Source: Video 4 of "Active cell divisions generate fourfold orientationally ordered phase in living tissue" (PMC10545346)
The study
The authors film whole living Parhyale embryos with multiview light-sheet microscopy, starting about three days after egg lay. They computationally extract the curved surface of the embryo, flatten it into a plane, and track cells to study how growth and tissue order are related in the trunk ectoderm, a single layer of cells at this stage.

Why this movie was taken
It gives an overview of the full embryo over the analysed period. A transgenic embryo carries a fluorescent nuclear marker (greyscale; each bright spot is a nucleus). No experimental perturbation is described. The single panel is a flattened map of the curved surface, made to balance distortion of angles and areas, so shapes and sizes are approximate, and the outline is the edge of the map. The embryonic tissue lies on a spherical yolk. Body axes are not labelled in the frames. The clock shows hours after egg lay, 72:30 to 91:55; images were recorded every 5 min. Scale bar 80 µm.

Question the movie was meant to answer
How do the number, positions and arrangement of cells across the embryo surface, and the shape of the tissue, change over this period?

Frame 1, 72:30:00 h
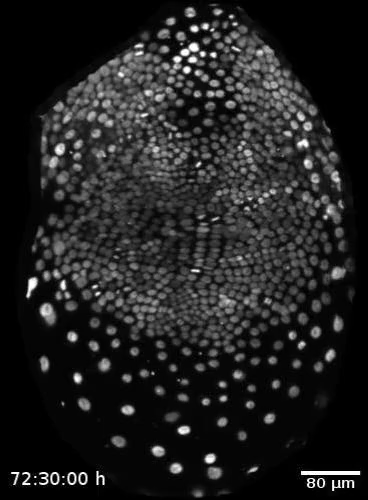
The embryo is a sheet of cells wrapped over a spherical yolk, and the nuclear marker shows each cell's position and, where chromatin condenses, its divisions. Two populations stand out. The germband, which builds the body, is packed with small nuclei. The widely spaced, mostly larger nuclei beyond its edge probably belong to extraembryonic cells stretched thinly over yolk.

In other work on Parhyale, trunk ectoderm cells align into transverse rows, starting anteriorly. Each row founds a parasegment, and its cells then divide in oriented rounds, mostly along the head-tail axis, turning one row into two and then four. Growth could therefore either disturb the lattice or help build it, which is what cell tracking can test.

At 72:30 the lattice is partial. Near the middle of the germband, nuclei already stack in ladder-like files and rows, while those toward the sparse yolk-covering region are dense but irregular, probably trunk not yet organised. The dense patches flanking a sparser zone at the opposite end are probably head lobes, which would make that end anterior. Scattered bright bars are condensed mitotic chromosomes. Several in the ordered zone lie parallel to the rows, implying spindles perpendicular to them, so row-multiplying divisions have probably begun there.

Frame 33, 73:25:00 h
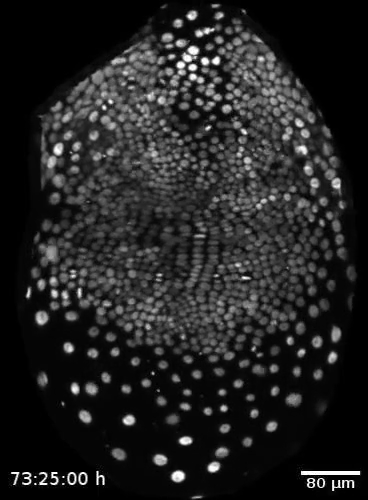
The germband is adding cells along its head-tail axis while its lattice stays readable, which supports the earlier inference about spindle orientation. In the ordered zone, a midline cell in metaphase at 72:30 splits first. By 73:25, cells at nearly the same level on both sides are dividing, and at least one has a plate parallel to the row that resolves into daughters stacked perpendicular to it. In other work these divisions spread from midline to flanks (PMC5929908), and this sequence fits. Near the germband's lateral edge, another cell divides at right angles to this, so the orientation is regional.

Nuclei shift rearward everywhere: about 7 µm near the presumed head, 9–10 µm in the ladder and 10–14 µm behind it. The whole embryo therefore drifts, with only a few micrometres left over that could mean posterior lengthening, and map distortion may contribute to that.

Over the yolk, some nuclei slide past or away from neighbours without visibly condensing. They probably belong to motile cells at another depth, perhaps yolk-associated, rather than to dividing ones. A similar large, diffuse nucleus brightens inside the ladder near the midline at 72:45 and fades by 73:00 without displacing the files, so such cells may also pass beneath the ectoderm.

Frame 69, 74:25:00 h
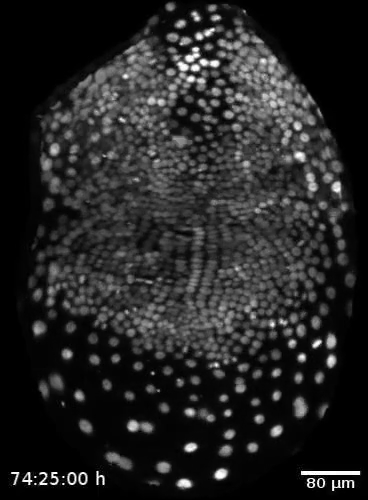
The trunk keeps adding cells, and its division pattern now separates into two regimes. In the ordered zone, midline cells toward the front divide in quick succession until about 73:55, and most nuclei there are back in interphase by 74:25, while a new plate parallel to the row has appeared on one rear flank. The ladder survives and its rows are somewhat easier to follow onto the flanks, so daughters are evidently settling into the lattice. In the less ordered posterior-lateral germband, divisions are scattered over both flanks with oblique or mixed orientations, which probably adds cells before rows form.

Posterior nuclei drift about 7 µm rearward against about 4 µm at the head, so any lengthening over this hour is small.

Over the yolk, one nucleus emerges at the germband edge and covers about 50 µm within 10 min. Another travels about 90 µm over the hour, mostly in a burst. Both pass close to or overlap near-stationary nuclei without pushing them aside. This strengthens the case for migratory cells in a separate layer, though a nuclear marker cannot identify their type.

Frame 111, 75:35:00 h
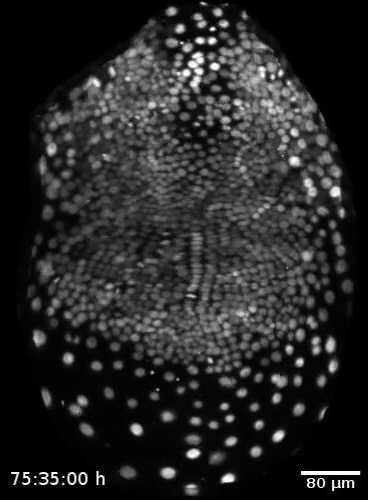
Row-multiplying division in the ordered trunk has moved posteriorly along the midline. Left-flank cells divide first, then by 75:35 a midline cell near the rear of the ladder carries a plate parallel to the rows while its neighbour in the next file is condensing. That fits the known front-to-back sequence, since earlier midline divisions lay further forward, and the files stay intact.

The presumed head lobes also enter a growth burst, with several cells condensing along one lateral edge from about 74:55 and others on the opposite side by 75:35. Shared cell-cycle timing is likely. A cell at the posterior-lateral margin divides too, and its daughters remain neighbours for an hour.

Nuclei at both ends and in the ladder shift posteriorly by a similar 5–10 µm, so this drift is not evidence of lengthening.

Over the yolk, one large nucleus migrates about 45 µm toward the germband while dimmer ones move away, so these probably motile cells lack a common heading.

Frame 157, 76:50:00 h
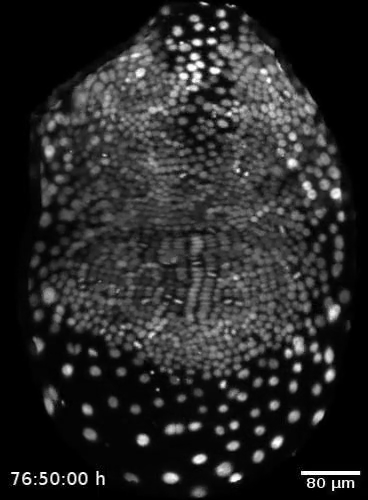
Row-multiplying division now sweeps outward from the midline, one file after another, near the rear of the ladder. The midline cell separates its chromosomes by 75:45 as its neighbour reaches metaphase; by 75:55 both have daughters stacked head to tail and the next file out carries a plate. By 76:50, plates at about the same level lie on both flanks. This is direct support for the midline-to-flank sequence, and roughly 10-min steps suggest graded cell-cycle timing, set by position or by a signal between neighbours.

The readable midline files extend farther rearward, so posterior cells are probably joining the lattice. Behind them, order does not yet govern division: one cell holds a transverse spindle and places its daughters side by side by 76:50.

Head-lobe divisions continue. Between the lobes, several nuclei of the sparse zone become elongated and lumpy at about 76:05–76:15, and smaller nuclei lie there afterwards, so cells probably multiply in this gap as well.

Posterior nuclei shift about 6–7 µm and head nuclei about 4–5 µm, so lengthening is at most slight. A large, diffuse nucleus appears beside the midline at 76:30 and drifts about 18 µm away from it by 76:45 without disturbing the files, again probably at another depth.

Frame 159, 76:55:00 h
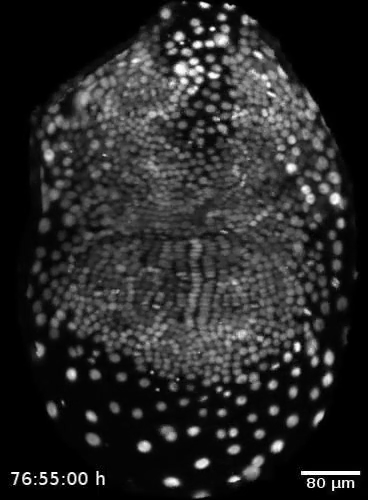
Row-multiplying division takes another step outward in the rear ladder. Cells carrying plates near the midline at 76:50 have left metaphase, and by 76:55 new plates lie farther out on both flanks, still parallel to the rows. The left front has moved about one file in 5 min, so the earlier 10-min step was not a fixed interval; graded cell-cycle timing remains the likely explanation.

Sparse cells just behind the germband also divide. One compact nucleus becomes two small bright ones about 13 µm apart, while two rounded nuclei, one at the germband edge and one farther back, condense into plates. Local proliferation, as well as migration, therefore populates this zone. New plates also appear in one presumed head lobe.

Over the yolk, a large nucleus probably moves about 40 µm toward the germband edge, ending against another nucleus, as expected of a motile cell at a different depth.

Head, ladder and posterior nuclei all jump rearward by 6–7 µm within these 5 min. Such a uniform shift is a movement of the whole embryo or its map, not lengthening.

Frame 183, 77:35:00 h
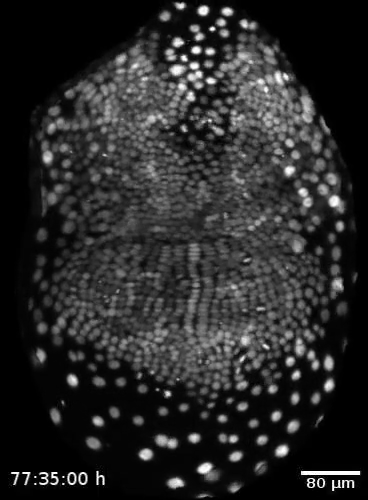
Row-multiplying division now occupies two levels of the ladder at once. The rear-row flank cells keep dividing, with plates parallel to the row, but the front barely advances outward on one flank in 40 min, so the sweep is not steady. Farther forward, a midline cell and its neighbour in the next file hold plates together at 77:00–77:10 and stack daughters head to tail by 77:20, just as the midline cell immediately behind reaches metaphase; it has split by 77:35. Successive rounds probably overlap, with older rows dividing again as younger rows finish a round, though without lineages this could be delayed first-round division.

Behind the ladder on the same flank, a cluster of cells enters mitosis from 77:20 with oblique plates lasting at least 10 min, adding cells where rows are not yet set. Margin cells that were condensed complete division, and the head-lobe burst subsides.

Head nuclei shift about 6 µm rearward and posterior ones about 8 µm, too similar to count as lengthening.

A large nucleus appears at the lateral margin at about 77:15 and changes shape over the next 20 min, while another brightens at the flank of the front ladder. Both fit motile cells.

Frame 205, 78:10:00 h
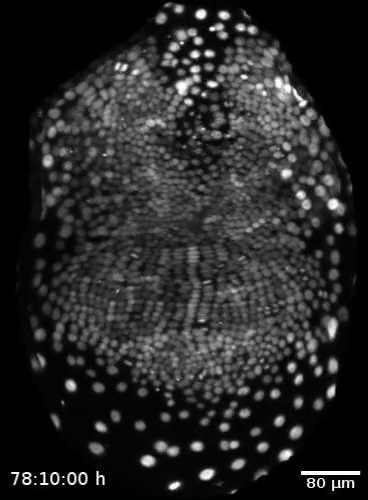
Two division fronts now run at once: an outward step on one flank, and what is probably a new row starting nearer the midline. The flank cell that sat in metaphase at 77:35 separates its chromosomes by 77:45. At least two neighbouring cells just outward carry plates by 77:55, and their daughters lie stacked head to tail by 78:10. The sweep therefore moves in pauses and small synchronous groups. Slightly farther rearward, a cell beside the midline file forms a plate at 77:50 and divides the same way, and another plate appears farther forward by 78:05, so rounds probably still overlap.

The cluster behind the ladder finishes mitosis with mixed orientations, adding cells without extending the lattice visibly. One head-lobe cell holds a plate from about 77:50 and splits by 78:10.

Along the lateral margin, one nucleus stretches and moves rearward roughly 60 µm, as expected of a migrating cell, though distortion near the map edge may exaggerate this. Posterior nuclei shift about 8–11 µm against 5 µm at the head, consistent with modest lengthening.

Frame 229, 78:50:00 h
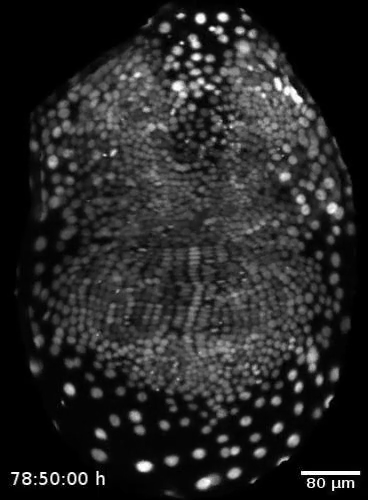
The trunk now recruits a new group of proliferating cells behind one flank of the ladder. One cell there carries a plate by 78:15. Three nearby cells, including one with a plate nearly along the row, are condensed by 78:25, and most have split by 78:45. Their oblique or mixed plates suggest shared cell-cycle timing without shared spindle orientation. Closer to the lateral margin, another cell's steep plate turns nearly parallel to the rows by 78:30 and its daughters stack head to tail by 78:45, so some spindles probably rotate into alignment before anaphase.

In the rear ladder, the cell beside the midline finishes dividing, its counterpart across the midline separates chromosomes by 78:25, and cells farther out follow by 78:45. This supports the suspected new row. Divisions farther forward continue, so rounds still overlap.

Over the yolk, one nucleus travels about 55 µm toward the germband without condensing, as expected of a motile cell. Posterior nuclei shift about 10 µm against 3–5 µm at the head, again suggesting lengthening.

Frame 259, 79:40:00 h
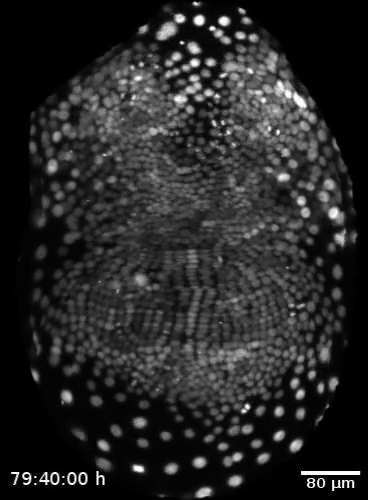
The rear trunk enters a quieter spell as its previous divisions finish, while the front of the ladder keeps dividing on one flank. Most rear-ladder and posterior-cluster cells return to interphase by 79:15, and the files remain straight, so the daughters have been accommodated without disorder. At the front, at least four cells on one flank pass through metaphase between 78:50 and 79:25, some with oblique plates, and a cell one file from the midline divides at 79:10–79:30. In the rear, one cell a few files from the midline holds a plate from about 79:10 and then splits head to tail. Far out on the opposite flank, another cell condenses by 79:25 and divides by 79:40 beside a newly condensed neighbour, probably the late lateral end of a sweep. A cell at the posterior margin takes about 25 min from condensation to separated chromosomes.

Head-lobe division resumes, with several condensed nuclei on one side by 79:40.

A large, diffuse nucleus appears within the ladder from about 79:00 and brightens without displacing the lattice. It stays visible far longer than the earlier brief flashes there, and probably lies beneath the ectoderm, perhaps a yolk-associated cell rising toward it.

Posterior nuclei shift about 7–12 µm against 3–6 µm at the head, continuing the modest lengthening.

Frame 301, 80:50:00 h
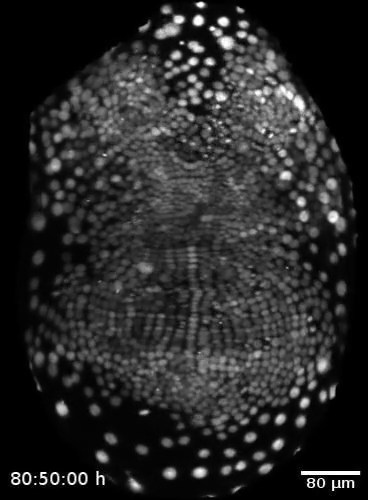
The trunk ends its quiet spell with two offset division fronts. In the rear ladder, adjacent cells several files from the midline carry plates parallel to the row at 80:05. Their daughters stack head to tail, and division has stepped farther out by 80:50. Meanwhile, a midline cell farther forward forms a plate at 80:05 and splits by 80:15, followed by neighbouring files over the next 35 min. This strengthens the case for overlapping rounds, though proof still needs lineages. The files stay straight as cells are inserted.

Behind the ladder, one cell takes about 25 min from early condensation to separated daughters, and others divide obliquely by 80:25. Posterior nuclei shift about 7–17 µm while head nuclei barely move, again consistent with lengthening.

A second large nucleus appears beside the midline at 79:50, crosses it by 80:15 after travelling roughly 60 µm, then fades by 80:35. It leaves the lattice undisturbed, so motile cells probably migrate beneath the ectoderm as well as over bare yolk.

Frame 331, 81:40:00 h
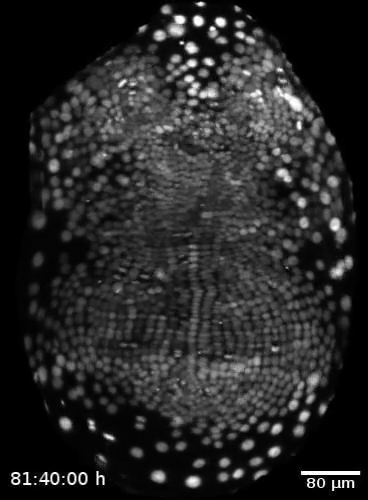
A new row of the rear ladder divides, starting at the midline. A cell beside the midline holds a plate parallel to the row by 81:05; it and close neighbours have stacked daughters by 81:15. New plates lie farther out by 81:25, and both flanks have condensed cells by 81:40. This again supports midline-to-flank timing. Other cells near the front of the ladder condense at about the same time, so rounds still overlap.

Behind the ladder, condensed, curved nuclei appear on both sides of the midline at 81:25 and break into brighter spots by 81:40. They are probably entering mitosis; their unusual form could mean deeper mesodermal precursors, but depth is unresolved.

Sparse cells beyond the posterior margin divide in succession: one splits by 81:15, a neighbour by 81:40, as another forms a plate. Both presumed head lobes proliferate again.

The large nucleus within the ladder drifts about 20 µm toward the midline and dims, again probably beneath ectoderm. Posterior nuclei shift about 9–12 µm while head nuclei barely move, consistent with continued lengthening.

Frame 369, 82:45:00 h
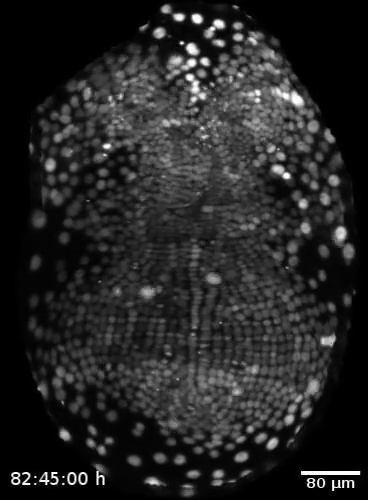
The rear ladder finishes one division sweep and starts another nearer the midline. The flank cells condensed at 81:40 have mostly divided by 82:05. A midline-file cell then forms a plate and separates its chromosomes head to tail by 82:25. Just behind it on one flank, neighbouring cells reach metaphase together at 82:25, and their daughters stack head to tail by 82:35–82:45, adding cells without breaking the files. The front of the ladder divides too: a flank group until about 82:05 and midline cells from 81:50, so old and new rows multiply together. The curved nuclei behind the ladder lose their condensed look, consistent with completed mitosis.

Beyond the posterior margin, the plate noted earlier has probably produced two separated nuclei. Posterior nuclei move 11–15 µm rearward while head nuclei barely shift, so lengthening continues.

Along one lateral margin, a bright nucleus bends and stretches until 82:25, thins to a strand by 82:35–82:40, and is probably the compact one at 82:45, about 60 µm rearward. Such shape changes suit a cell squeezing through a narrow space, despite edge distortion. Two large nuclei lie within the ladder, one brightening by 81:50, the other moving to the midline by 82:40. The surrounding files stay intact, so both probably sit beneath the ectoderm.

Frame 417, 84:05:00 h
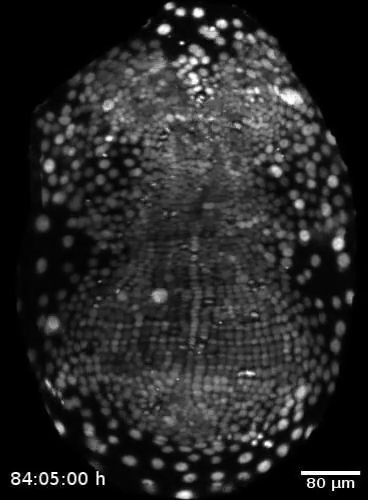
The trunk now divides at several levels at once, and its lattice is no longer equally tidy everywhere. Midline cells at the front of the ladder carry plates at several successive levels from 83:10 to 83:50, so that file multiplies almost as a unit. On one flank of the middle ladder, two plates at 83:10 become a cluster by 83:25, some oblique. Daughters there are small and harder to assign to rows, perhaps an early shift to the less uniform later divisions known from other work (PMC5929908).

Farther rear, the lattice stays crisp. Two neighbouring lateral cells share metaphase at 83:25 and yield a neat two-by-two block by 83:35, while another row starts at the midline by 83:50. Posterior-margin cells condense and divide by 84:05.

A large nucleus crosses that flank toward the midline, covering roughly 75 µm by 83:40, then wanders back and is lost after 83:50, as expected of a cell migrating beneath the ectoderm.

Head-end nuclei shift forward 4–8 µm while posterior ones move rearward 5–10 µm, again consistent with lengthening.

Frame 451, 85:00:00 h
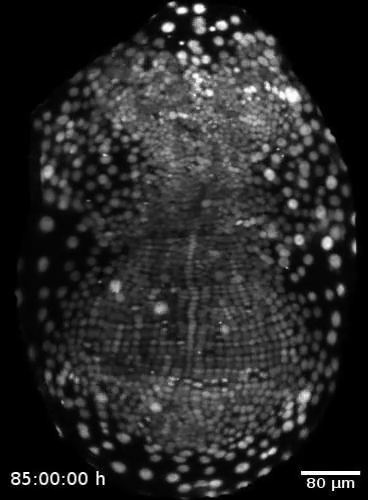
The rear trunk ends a lateral sweep and divides the next band almost as a unit. Two neighbours several files from the midline hold aligned plates until 84:15 and split head to tail by 84:25. Cells nearer the midline follow: several have stacked daughters by 84:50, and by 85:00 division spans the midline. The flank pair thus divided first, either closing the preceding row's sweep or breaking the midline-first rule. The ladder stays straight, so it absorbs the new cells.

A large nucleus over the yolk at the lateral margin probably moves into the lattice, travelling about 110 µm net by 84:45. This is the best evidence so far that the nuclei over yolk and those apparently beneath ectoderm are one motile population. On the opposite flank, another moves about 70 µm between 84:50 and 85:00. Neither displaces the files.

Posterior nuclei shift only about 3–6 µm rearward and head-end ones about 2 µm forward, so lengthening has slowed.

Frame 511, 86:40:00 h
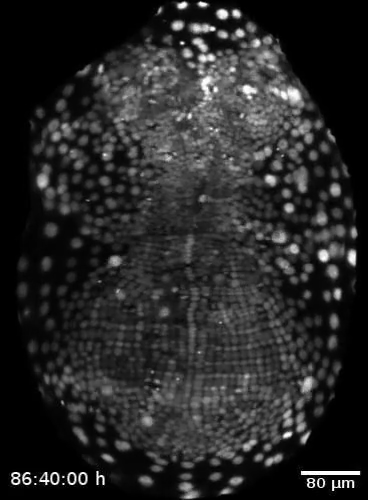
The rear trunk completes the band that was dividing at 85:00, and this helps settle its order. Division spans the midline at 85:00, plates lie farther out on one flank by 85:15, and the band is largely back in interphase by 85:35. The flank pair that divided earlier therefore probably closed the preceding row's sweep, leaving the midline-first rule intact. Readable files now reach farther rearward, beyond what drift explains, so posterior cells are evidently being recruited into the lattice.

The next local burst at the rear is one-sided: cells a few files from the midline carry plates by 86:25 and are mostly separating by 86:40. Mid-ladder cells divide on one flank around 85:35 and on the other from about 85:55 to 86:30, and small groups near the presumed head condense from 86:25.

One large nucleus at the ladder's edge wanders about 35 µm headward, while another deeper in the ladder dims nearly in place, so motility is intermittent. Nuclei near the rear margin shift roughly 6 µm rearward, consistent with slow lengthening.

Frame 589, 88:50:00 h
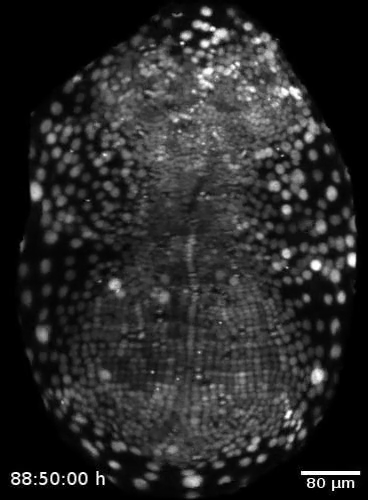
The trunk keeps multiplying its rows, with the two flanks slightly out of step. Behind the tidy ladder, cells just beside the midline on one side carry plates parallel to the row by 87:05 and the next file out follows by 87:20. A cell at about the same level on the other side reaches metaphase by about 87:25 and splits by 87:45, roughly 20–30 min later. The midline-first rule therefore seems to hold more firmly than exact left–right synchrony. Mid-ladder flank cells divide at 87:20–87:30 on one side and 87:30–88:00 on the other, with a later group at 88:30–88:50. The rear files stay straight and closely packed, but rows at the ladder's front become harder to read, probably as later, less uniform divisions refine the pattern, though tissue thickening could also blur it.

Posterior-margin cells condense by 88:30. Small bright nuclei are frequent in the anterior germband; some are probably mitotic, but cell death is not excluded.

Large nuclei keep roaming without displacing files. One moves about 60 µm rearward by 87:15, then about 50 µm toward the midline by 88:00 and partly back; another heads about 45 µm toward the rear-lateral margin by 87:20 and has returned by 88:40. These reversing, unrelated paths argue for individual migration, not tissue flow.

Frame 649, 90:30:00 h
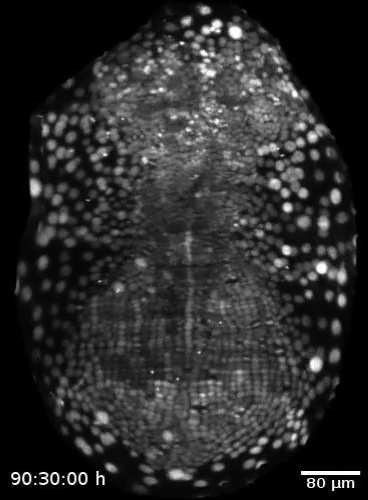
The anterior germband starts to build local form as the rear trunk goes on multiplying its rows. In one presumed head region, a patch of small nuclei that is already rounded at the start becomes a nearly concentric cluster, clear by 90:15–90:30. Condensed cells appear in and beside it from about 89:15, so local proliferation probably contributes. It may be an early appendage bud or head primordium, but the flattened map cannot show outgrowth. Nearby, compact bright nuclei near the midline stay abundant throughout, longer than a brief mitotic burst would explain. Dying cells or compact progenitors become more plausible.

Behind the ladder, a cell beside the midline on one flank carries a plate at 89:00–89:10 and splits by 89:20; on the other flank one does so at 90:00–90:10 and splits by 90:20. A lateral group divides around 89:40. The midline file stays straight and reads more continuously through the ladder.

One large nucleus, near-stationary until about 90:00, moves about 60 µm rearward by 90:20, then pauses, again consistent with intermittent migration. Rear nuclei do not move farther back here, so lengthening has paused or become too slow to see.

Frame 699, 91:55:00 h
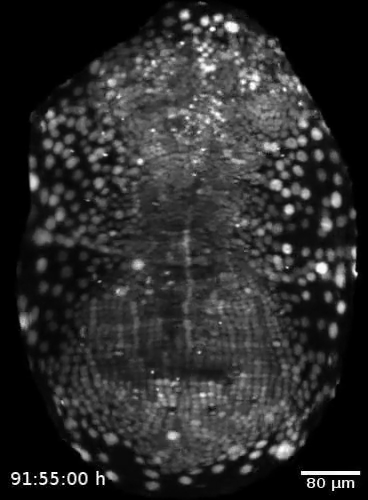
The trunk ends the movie still multiplying its rows without losing its lattice. Around 90:45, several cells at the ladder's lateral edge condense together, and by 91:10 most are back in interphase. In the rear ladder, division probably moves from beside the midline, where it finished by 90:30, to files farther out on that flank by 90:55–91:40, while cells far out on the opposite flank also divide around 90:55. A new level then starts nearer the midline, with plates at matching positions on both flanks by 91:40, so left–right timing can be close even if not strict. The files remain straight, which suggests that oriented division maintains order here as cells are added.

In the anterior germband, the rounded cluster persists and still contains dividing cells, favouring a developing primordium over a passing mitotic group. The small bright nuclei near the midline also persist, so dying cells remain plausible.

Large nuclei still roam. One behind the ladder moves roughly 40 µm headward by 91:10, then disappears; another brightens beside the midline of the front ladder at 91:00–91:20 and vanishes within 5 min, as if sinking out of view. Further trunk lengthening is unclear.

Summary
The germband builds the trunk by recruiting loosely packed posterior cells into a lattice of rows and files, then multiplying the rows through oriented division. At 72:30 only a short ladder is readable. By 76:55 it has straight files around a distinct midline file, and by 85:00 it has roughly doubled in length and spread onto both flanks.

Most ladder divisions place daughters head to tail. They often begin near the midline and move outward in uneven steps, as in the band spanning the midline at 85:00, and as known for Parhyale (PMC5929908). Behind the ladder, orientations are mixed until cells join it, so growth and ordering advance rearward together. Rounds probably overlap, because front and rear rows divide at the same times.

Meanwhile the anterior germband changes form. The sparse zone between the presumed head lobes is largely filled by 85:00, and a rounded cluster, probably a primordium, takes shape from about 88:45 and is clear by 90:15. Large, probably deeper nuclei roam throughout without disrupting the files. By 91:55 rows are still multiplying, though those at the ladder's front are hard to read.

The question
The movie answers this clearly in outline and partly in detail. Resolved nuclei on the map rise from roughly 1,100 to 1,300 by 85:00, an underestimate because crowded nuclei merge, and trunk nuclei look smaller and closer together. Irregular cells become a lattice that expands rearward (72:30, 76:55, 85:00).

The dense sheet's rear edge advances by about 170 µm, some 150 µm of it before 85:00. The ladder's front drifts only about 40 µm the same way, so lengthening is plain overall, although early intervals are dominated by whole-embryo drift and map distortion affects the size. It comes from cells joining the rear as well as from movement. The germband also narrows to a waist ahead of the ladder, by about a third (roughly 340 to 230 µm by 84:05), flanked by sparse nuclei (79:40 to 91:55). Order persists through division, but without lineages, order measurements or a perturbation, the movie cannot show that division creates it.

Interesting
Large nuclei cross both yolk and lattice in bursts, covering up to about 70 µm in 10 min and 110 µm net in 40 min, along differing and reversing paths; at the lateral margin some thin to strands and round up again. They could be yolk-associated cells or early blood-like cells migrating beneath the ectoderm. I am fairly confident of the motility but not of identity or depth. Depth-resolved tracking with membrane and lineage markers would test both.

Small bright nuclei lie near the anterior midline from about 79:30 and persist to 91:55, longer than a mitotic burst should. They could be dying cells or compact neural progenitors. Confidence is low; live caspase reporters, phospho-histone H3 and neural markers would separate these.

The waist forms as lateral nuclei become sparse and the head lobes come together. Cells may converge toward the midline, or lateral cells may flatten into extraembryonic tissue. Narrowing is clear, its mechanism is not. Three-dimensional tracking with membrane labels would distinguish these, and blocking myosin or division would test what drives it.

